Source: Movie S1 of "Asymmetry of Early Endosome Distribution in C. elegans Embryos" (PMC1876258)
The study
The authors examine where early endosomes, the first compartment that receives endocytosed material, lie in early C. elegans embryos and how they behave during the first cell cycle, using antibody staining of fixed embryos and live imaging.

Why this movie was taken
It is the live recording of early endosomes in a one-celled embryo with no mutation or RNAi affecting polarity. The embryo expresses GFP fused to the tandem FYVE domains of EEA-1 from the germline pie-1 promoter; GFP marks early endosomes. Left panel: DIC, in which the pronuclei are visible; the centrosomes are associated with them but carry no marker. Right panel: GFP at the same time, spinning disk confocal, central focal plane. The text places the movies around nucleocentrosomal rotation of the first division. Image pairs 1 s apart, 140 s in total. No clock or scale bar; the orientation is not stated for this movie (the paper's Figure 1 has anterior left).

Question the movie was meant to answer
How are early endosomes distributed in the living one-celled embryo, and do individual ones move, how fast and in what directions?

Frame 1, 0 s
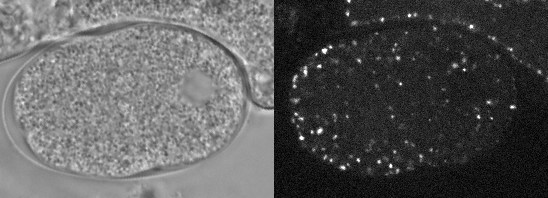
The system is a one-celled C. elegans embryo sorting newly internalised membrane while it prepares its first, asymmetric division. Early endosomes receive endocytic vesicles, and RAB-5 and its effectors help build their identity; their PI3P recruits the FYVE domains of EEA-1, so each GFP spot reports PI3P-rich endosomal membrane, not cargo uptake itself. In other cells, dynein carries endosomes toward microtubule minus ends, here at the centrosomes, while kinesins or actin can move them elsewhere. The sperm-derived centrosomes also trigger PAR polarity, and later rotate with the pronuclei to align the spindle along the long axis. The movie asks whether endosomes follow this polarity and whether individual ones travel.

At the start, the nuclear region lies near one end as a smooth area free of yolk granules. This end is probably posterior, with the pronuclei at or near meeting, although I cannot resolve two. Endosomes are already unevenly distributed: the largest, brightest ones crowd the cortex at the opposite, presumably anterior end and extend along one flank, while the central cytoplasm holds sparse, small ones. Several also lie on two sides of the nuclear region, possibly near the unmarked centrosomes. The row along the upper boundary probably belongs largely to the neighbouring embryo. One frame cannot show movement.

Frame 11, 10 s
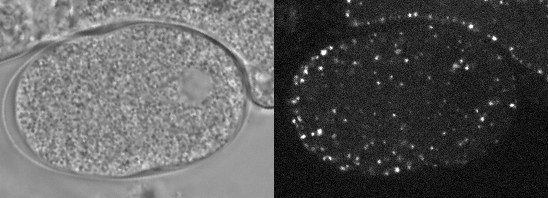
Most endosomes hold their places over these ten seconds, so the anterior enrichment is maintained by vesicles that stay put rather than by a visible stream arriving. The largest endosome just inside the anterior cortex and its smaller companion barely shift. Most cortical neighbours jostle by less than their own width, as expected if actomyosin or tethers at the cortex confine them, although crowding by yolk could do the same.

One bright cortical endosome is an exception. Taking a typical 50 µm embryo length, it moves about 2 µm along the anterior cortex and slightly inward within six seconds, near 0.35 µm/s, swinging past a neighbour before it settles. The endosomes around it do not follow, so an individual pull is likelier than cortical flow. Smaller endosomes in the cytoplasm mostly creep at under about 0.1 µm/s, closer to drift than to motor runs. Several others brighten or fade, probably by crossing the thin optical section rather than by gaining or losing PI3P.

The clusters flanking the nuclear region persist, which fits retention near the centrosomes but shows no inward transport. The nuclear region itself does not measurably move, so centration is not yet visible.

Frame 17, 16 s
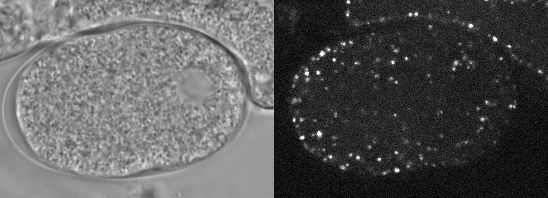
Most endosomes still hold their positions, but a bright one just beneath the anterior flank cortex now moves on its own. It travels anteriorly and inward for about four seconds, then turns back over the last two, recovering part of the distance. Assuming a 50 µm embryo, it covers nearly 2 µm at roughly 0.4 µm/s. Its cortical neighbours and the largest anterior endosome barely shift, which argues against bulk flow. A brief microtubule-motor run with a reversal is plausible, but actin-driven movement or tugging by an attached organelle could do the same.

Deeper in, a small endosome drifts anteriorly at about half that speed, while others brighten or fade in place, again probably by crossing the focal plane. The cluster on one side of the nuclear region loosens and dims slightly without a directed exit, and the nuclear region shows no clear rotation or centration.

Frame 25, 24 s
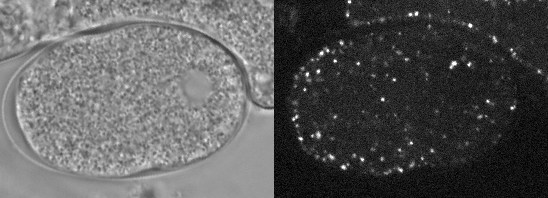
The endosomes on one flank of the nuclear region now bunch together: the loose group resolves into a bright, elongated clump with one neighbour beside it. The loosening I described at 16 s was therefore temporary. If a centrosome lies there, dynein pulling along its microtubules could gather them, but the group itself moves little, and local clustering or a shift into focus would look similar.

At the anterior cortex, two endosomes close from about 1.6 to 0.6 µm apart (50 µm embryo assumed) and end up nearly touching. This could be tethering before RAB-5-dependent homotypic fusion, but they remain separate spots. A deeper endosome drifts anteriorly at roughly 0.2 µm/s, dimming on the way, while neighbouring endosomes hold still, so the cytoplasm is not streaming as a whole.

A bright endosome appears mid-cytoplasm within about a second and then stays almost fixed, most likely having entered the optical section. Anterior enrichment persists, and the nuclear region shows no clear centration or rotation.

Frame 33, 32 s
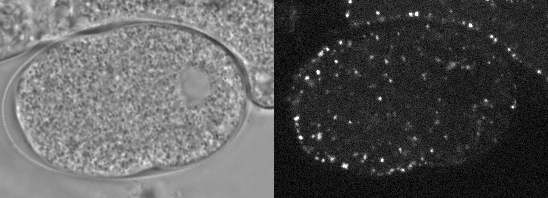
The bunched endosomes beside the nuclear region fade together from about 29 s, blurring in place without scattering or leaving as separate spots. Their immediate neighbours dim too, so the group has probably tipped out of the optical section; synchronous PI3P loss is less likely. If these endosomes are held around a centrosome, the nucleocentrosomal complex may be starting to turn, but the unmarked centrosome leaves this a guess. The nuclear region has advanced anteriorly by no more than about 0.2 µm (50 µm embryo assumed), and mid-cytoplasmic endosomes show no net anterior drift, so neither centration nor flow is established here.

One endosome below the anterior flank stays nearly still until about 28 s, then runs inward roughly 2 µm at about 0.5 µm/s, dimming at the end. Nearby endosomes do not follow, which favours individual transport, possibly along a microtubule by dynein. Its path crosses the long axis rather than pointing at the nuclear region. The cortical anterior enrichment persists.

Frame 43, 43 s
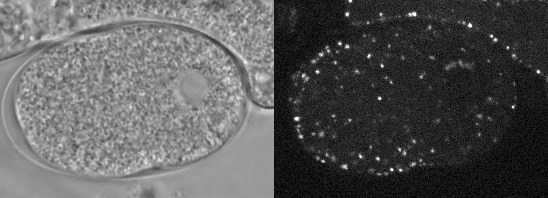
The endosomes beside the nuclear region come back into view as a curved row that caps its margin, so the group persisted through the fading I described at 32 s. The patch first sharpens at about 36–38 s, then by 40–43 s a chain of spots spans roughly 5 µm (50 µm embryo assumed). Repeated loss and recovery in one place favours in-and-out focal movement of a retained group over PI3P turnover. Dynein anchoring around a centrosome could hold them, though association with the nuclear envelope or exclusion of yolk there would fit too. The nuclear region meanwhile takes a first clear step of about 0.6 µm toward the anterior, and mid-cytoplasmic endosomes show no net anterior drift with it. That fits the start of centration, but without a turning axis I still cannot claim rotation.

Elsewhere, an endosome near the anterior flank creeps 0.8 µm toward the cortex and dims, while a subcortical one on the opposite flank, nearly still until 41 s, hops anteriorly at about 0.4 µm/s. The bright mid-cytoplasmic endosome stays fixed, arguing against bulk streaming. Anterior enrichment persists.

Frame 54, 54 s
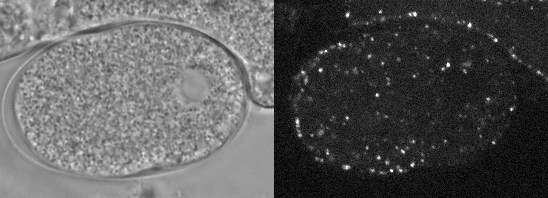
The group of endosomes capping the nuclear region breaks up, so its members are not locked into one rigid shell. One bright endosome emerges at the row's anterior side by 45 s; a fainter companion beside it sharpens by about 52 s, and a dim cluster stays a few micrometres behind. This pair then shifts anteriorly together, most clearly after 50 s, at roughly 0.2 µm/s (50 µm embryo assumed). Shared movement suggests a common attachment, perhaps to centrosomal microtubules, but the sharpening may just be entry into focus. The nuclear region itself pauses, moving less than about 0.1 µm along the axis, so the pair is not simply carried by it, and no rotation is visible.

Between this pair and the embryo's middle, a small endosome completes an anterior run of about 1.7 µm that began near 41 s, then almost stops from 45 s. Two fainter spots trail it until 50 s, possibly a string of vesicles or a tubule, then fade. The bright mid-cytoplasmic endosome creeps under 0.1 µm/s, so it is not strictly fixed. Anterior enrichment persists.

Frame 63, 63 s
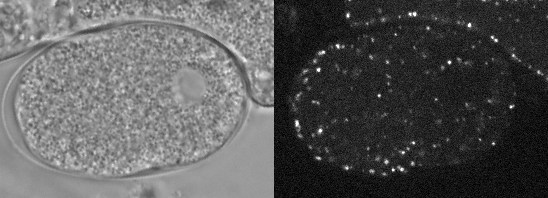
A small endosome runs posteriorly toward the endosome pair beside the nuclear region. Nearly still until 54 s, it passes a faint neighbour that stays behind and covers about 2.7 µm between 55 and 57 s, roughly 1.3 µm/s (50 µm embryo assumed), then halts. If a centrosome lies near the pair, this is the inward direction expected of dynein, but no track or motor is marked.

An endosome near the anterior cortex also makes a short run, about 2.5 µm into the cytoplasm over three seconds, near 0.8 µm/s. It then stops and creeps slightly back. Nearby cortical endosomes stay put, so a motor is a better explanation than streaming. After stopping it elongates and resolves into two touching spots, which could be fission, a tubule, or two endosomes tilting into focus.

The endosome pair stops advancing, while the nuclear region resumes its anterior movement by roughly 0.4 µm. A yolk-poor lobe on its anterior side becomes clearer, perhaps a centrosomal zone or part of a pronucleus, but rotation is not established. Anterior enrichment persists, yet only about half as many bright endosomes now lie in this plane there as at the start. The neighbouring embryo's endosomes are as bright as before, so bleaching is not the main cause; tilt out of the section or dispersal could be.

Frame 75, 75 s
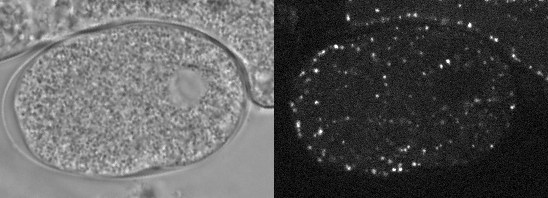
The nuclear region keeps moving anteriorly, about half a micrometre in 12 s (50 µm embryo assumed), which extends the advance seen since 32 s and makes early centration more convincing. In other one-celled C. elegans embryos, dynein and dynactin are needed for this movement, and pulling by dynein-driven organelles is one proposed source of force (PMC5552355). Mid-cytoplasmic endosomes also drift about a quarter of a micrometre anteriorly, so cytoplasmic flow may contribute part of it. Rotation remains undemonstrated: the yolk-poor lobe stays on the anterior side, and no axis is seen turning.

The bright endosome at the nuclear region's anterior side fades by 67–69 s, then returns by 71 s in nearly the same place; its companion is bright again by 75 s. This favours a retained group bobbing through focus over PI3P loss. The cluster on the opposite side loosens, without clear transport outward.

Near the anterior cortex, the endosome that had resolved into two touching spots is a single bright one by 71 s, so my fission option at 63 s looks less likely, although refusion or tilting would fit. Anterior enrichment persists.

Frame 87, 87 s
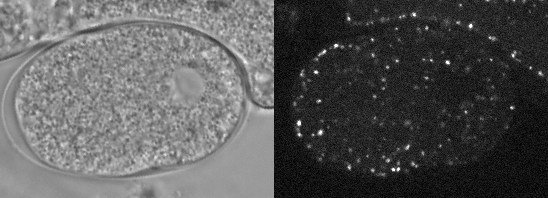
The nuclear region slows: it gains only about 0.2 µm anteriorly in 12 s and wobbles about as far toward the nearer flank (50 µm embryo assumed). Motor pulls may be balancing briefly, but the ground already gained is kept. The yolk-poor lobe persists on its anterior side, and no turning axis is visible.

The endosome pair beside it separates. One endosome stays bright and almost still, while its companion dims by 79 s. Just anterior, an elongated endosome, possibly that companion, moves anteriorly and inward about 1.8 µm from 81 to 87 s, roughly 0.3 µm/s. Another endosome nearby runs the other way, about 2.4 µm inward and toward the nuclear region between 78 and 83 s at about 0.5 µm/s. Opposite directions beside a stationary neighbour argue for individual transport, perhaps along centrosomal microtubules, and against streaming. Across the nuclear region, the retained cluster fades by 87 s without visible departures, probably leaving focus.

Near the opposite flank, three endosomes draw into one elongated patch, consistent with docking or overlap; fusion is unproven. Anterior enrichment persists.

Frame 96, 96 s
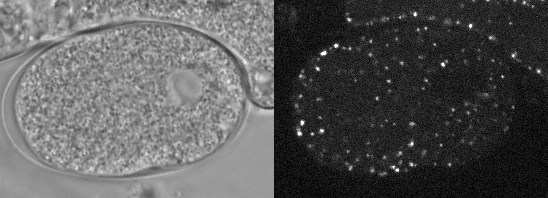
The endosome that had held still beside the nuclear region now divides or lets go of a partner. Its spot becomes two-lobed by 93 s, and by 95 s the bright part sits about 1 µm anterior and inward (50 µm embryo assumed), leaving a fainter spot near the original position. It then stops. Fission under motor pull would look like this, but so would the separation of two docked endosomes. The step is brief and its neighbours barely move, so streaming is unlikely.

Across the nuclear region, the faded group becomes visible again and several nearby endosomes sharpen around 93 s, supporting loss of focus rather than PI3P turnover.

Near the opposite flank, the elongated patch loosens into a short string by 91 s, then becomes one compact, bright endosome about 1 µm deeper. That keeps fusion possible without excluding overlap.

The nuclear region picks up again after about 90 s, gaining 0.4 µm anteriorly and about as much inward. Mid-cytoplasmic endosomes show no anterior drift, so it is not merely carried by flow; rotation remains unresolved. Anterior enrichment persists.

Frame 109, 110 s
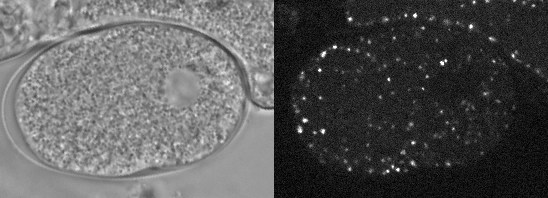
One endosome leaves the retained group beside the nuclear region, the clearest individual departure from it so far. It barely moves until about 98 s, then travels about 2.4 µm anteriorly, skirting the nuclear region, mostly between 100 and 103 s at roughly 0.6 µm/s (50 µm embryo assumed). It looks stretched on arrival, then stays put. Others in the group remain, and the bright mid-cytoplasmic endosome only wobbles, so a motor run is likelier than streaming. If a centrosome lies within the group, this run is outward, suggesting kinesin or actin; without a centrosome marker, dynein remains possible.

On the other side of the nuclear region, the two spots that separated at 96 s stay less than 1 µm apart and are both distinct by 108 s. Their separation has stalled, so fission remains unproven. The compact endosome near the opposite flank persists as one spot, modestly favouring fusion over overlap.

The nuclear region advances about half a micrometre anteriorly and looks less round, but no axis visibly turns. Anterior enrichment persists.

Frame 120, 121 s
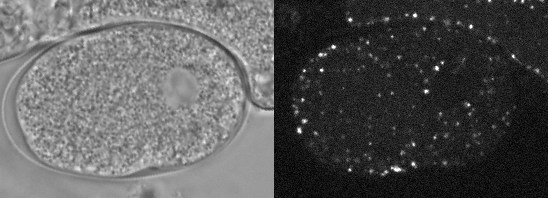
The endosomes around the nuclear region rearrange late in this interval, and two on its anterior side now move the same way. The two spots last described as stalled touch by 112–117 s, then separate again from 118 s, so they behave more like docked partners than the products of one fission. By 121 s the brighter one has moved about 1.8 µm anteriorly and inward in three seconds, near 0.6 µm/s (50 µm embryo assumed), while a smaller neighbour creeps around the anterior margin. Another endosome there sharpens abruptly, probably entering focus. Across the nuclear region, an endosome in focus since 112 s shifts slightly posteriorly. If these groups track the centrosomes, this could be an early hint of rotation, but independent motor runs would fit too.

The large endosome just inside the anterior cortex, in view since the start, vanishes between about 112 and 115 s while its smaller companion stays. So abrupt a loss beside a visible neighbour most likely means it left the optical section, although dissolution of its PI3P coat cannot be excluded. The brightest anterior endosome left in view is one pressed against the cortex.

The mid-cytoplasmic endosome drifts about 1 µm toward the nearer flank and dims. Anterior enrichment persists.

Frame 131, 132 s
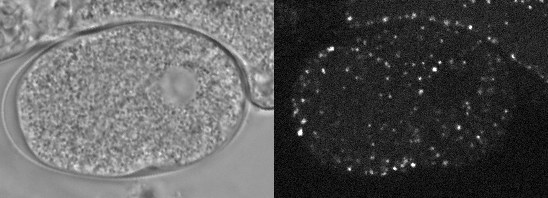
One endosome runs away from the nuclear region while the group along its anterior margin rearranges. The runner, a little anterior of that group, covers nearly 3 µm anteriorly from about 121 to 127 s at roughly 0.45 µm/s (50 µm embryo assumed), then stops. Its neighbours do not follow, so a motor run, outward if a centrosome lies by the group, is likelier than streaming.

At the anterior margin, the brightest endosome opens into two dimmer spots about 1.3 µm apart by 122–123 s and draws back into one by 126 s. That looks like docked partners parting and rejoining, though tilting of a pair through focus would resemble it. The nuclear region moves only about 0.4 µm, no more than the cytoplasmic drift around it, so attachment of these endosomes to the nucleocentrosomal complex is not shown. A line inside it separates a sharp posterior disc from a paler anterior lobe, probably the border between apposed pronuclei.

The patch at the opposite flank, just anterior to the furrow-like indentation, splits by 125–126 s into at least three spots, so this one was docked or overlapping endosomes. Across the nuclear region, the group dims into a loose string without clear coordinated movement, so my hint of rotation gains no support. Anterior enrichment persists.

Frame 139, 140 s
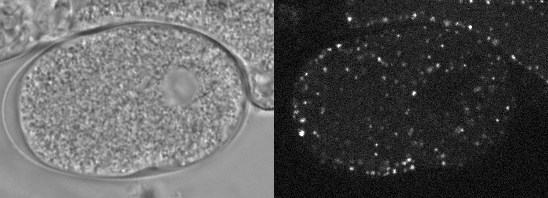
The bright endosome at the anterior margin of the nuclear region now moves away on its own. It stays nearly in place until about 136 s, then steps roughly 1 µm anteriorly by 139 s (50 µm embryo assumed), while the nuclear region shows no further advance. A brief motor run, outward if a centrosome lies there, is likely. Its neighbour drifts anteriorly more slowly and dims from about 136 s into a faint row along the nuclear margin, probably leaving focus.

Across the nuclear region, an endosome shifts about 0.7 µm posteriorly and dims. These opposing movements would suit rotation, but they are small and no turning pronuclear axis is visible.

The brightest endosome left at the anterior cortex stays nearly fixed, and cortical enrichment lasts to the end, though weaker than at the start. Over the movie, endosomes were therefore asymmetrically distributed yet individually mobile, mostly confined with occasional short runs at about 0.3–1.3 µm/s in varied directions. The nuclear region's net anterior advance supports centration; its cause, the motors moving endosomes, and rotation remain unproven.

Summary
The one-celled embryo sorts internalised membrane through early endosomes, whose PI3P recruits the GFP-FYVE marker, while it positions its pronuclei for an asymmetric division. Endosomes were enriched at the presumed anterior cortex and adjoining flanks from 0 to 140 s. Detected cortical endosome signal was about three times higher in the anterior than the posterior half at first and about 2.3 times at the end. Bright anterior endosomes in this plane roughly halved by 60 s, while the neighbouring embryo's stayed as bright, so bleaching is not the main cause. The large subcortical anterior endosome kept its place, then vanished from view at 112–115 s.

Most endosomes jostled or drifted. A few made short individual runs at about 0.3–1.3 µm/s (50 µm embryo assumed), for example around 28–32, 55–57, 100–103 and 121–127 s, while neighbours stayed put. Motors are likely, but neither motor nor track was labelled. Many fades and returns fit passage through the optical section better than PI3P turnover.

The nuclear region advanced 3–4 µm anteriorly, mostly between about 20 and 130 s, at roughly 2 µm per minute, with pauses but no clear reversal. Mid-cytoplasmic endosomes drifted less than half as far, so flow alone does not explain it. Centration is well supported, though its cause is not shown. No pronuclear axis visibly turned, so rotation remains undemonstrated.

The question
The movie answers the question partly. Distribution is clear in this focal plane: endosomes are asymmetric throughout (0, 32, 63, 110 and 140 s), larger and denser at the cortex opposite the nuclear region, with sparser cytoplasmic ones and groups flanking the nuclear region. Calling the enriched end anterior is inferred from the pronuclear position.

Individual movement is also shown, in varied directions: toward the nuclear region (55–57 and 78–83 s), away from it (121–127 s), and with reversal (16 s). Automated tracking found 56 short directed steps, 28 toward the nuclear region, 18 away and 10 across, which is at most a weak inward bias because some links may be wrong. In other embryos at this stage, early endosomes move toward centrosomes and need dynactin to do so (PMC5552355). Speeds are estimates without a scale bar. One plane at 1 s intervals loses endosomes and misses faster runs. One embryo cannot establish how the asymmetry arises or prove that it depends on polarity.

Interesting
1. Cortical endosomes on the flank away from the neighbouring embryo thin out near the furrow-like indentation (0, 63 and 140 s). The anterior PAR or actomyosin domain may promote endocytosis or retention there. I am moderately confident of the boundary, less of its cause. Test: image endosomes with PAR-6, PAR-2 and myosin, then shift the boundary by partial RNAi.

2. Endosome groups remain beside the nuclear region as it advances 3–4 µm (0 to 140 s), although individuals arrive nearby (55–57 s) and leave (100–103 s). This suggests a pericentrosomal pool with exchanging members, and inward-moving organelles could also help pull the centrosomes to the centre. Confidence is moderate for persistence, low for centrosomal attachment. Test: label centrosomes and microtubules, track in three dimensions, and deplete dynein briefly.

3. Some endosomes touch and later separate (112–119 s), part and rejoin (121–126 s), or split from a merged patch (125–126 s). Docking may often be reversible, but overlap in projection is equally possible. Confidence is low. Test: faster z-stacks, photoconversion to detect membrane mixing, and depletion of RAB-5 or its tethers.

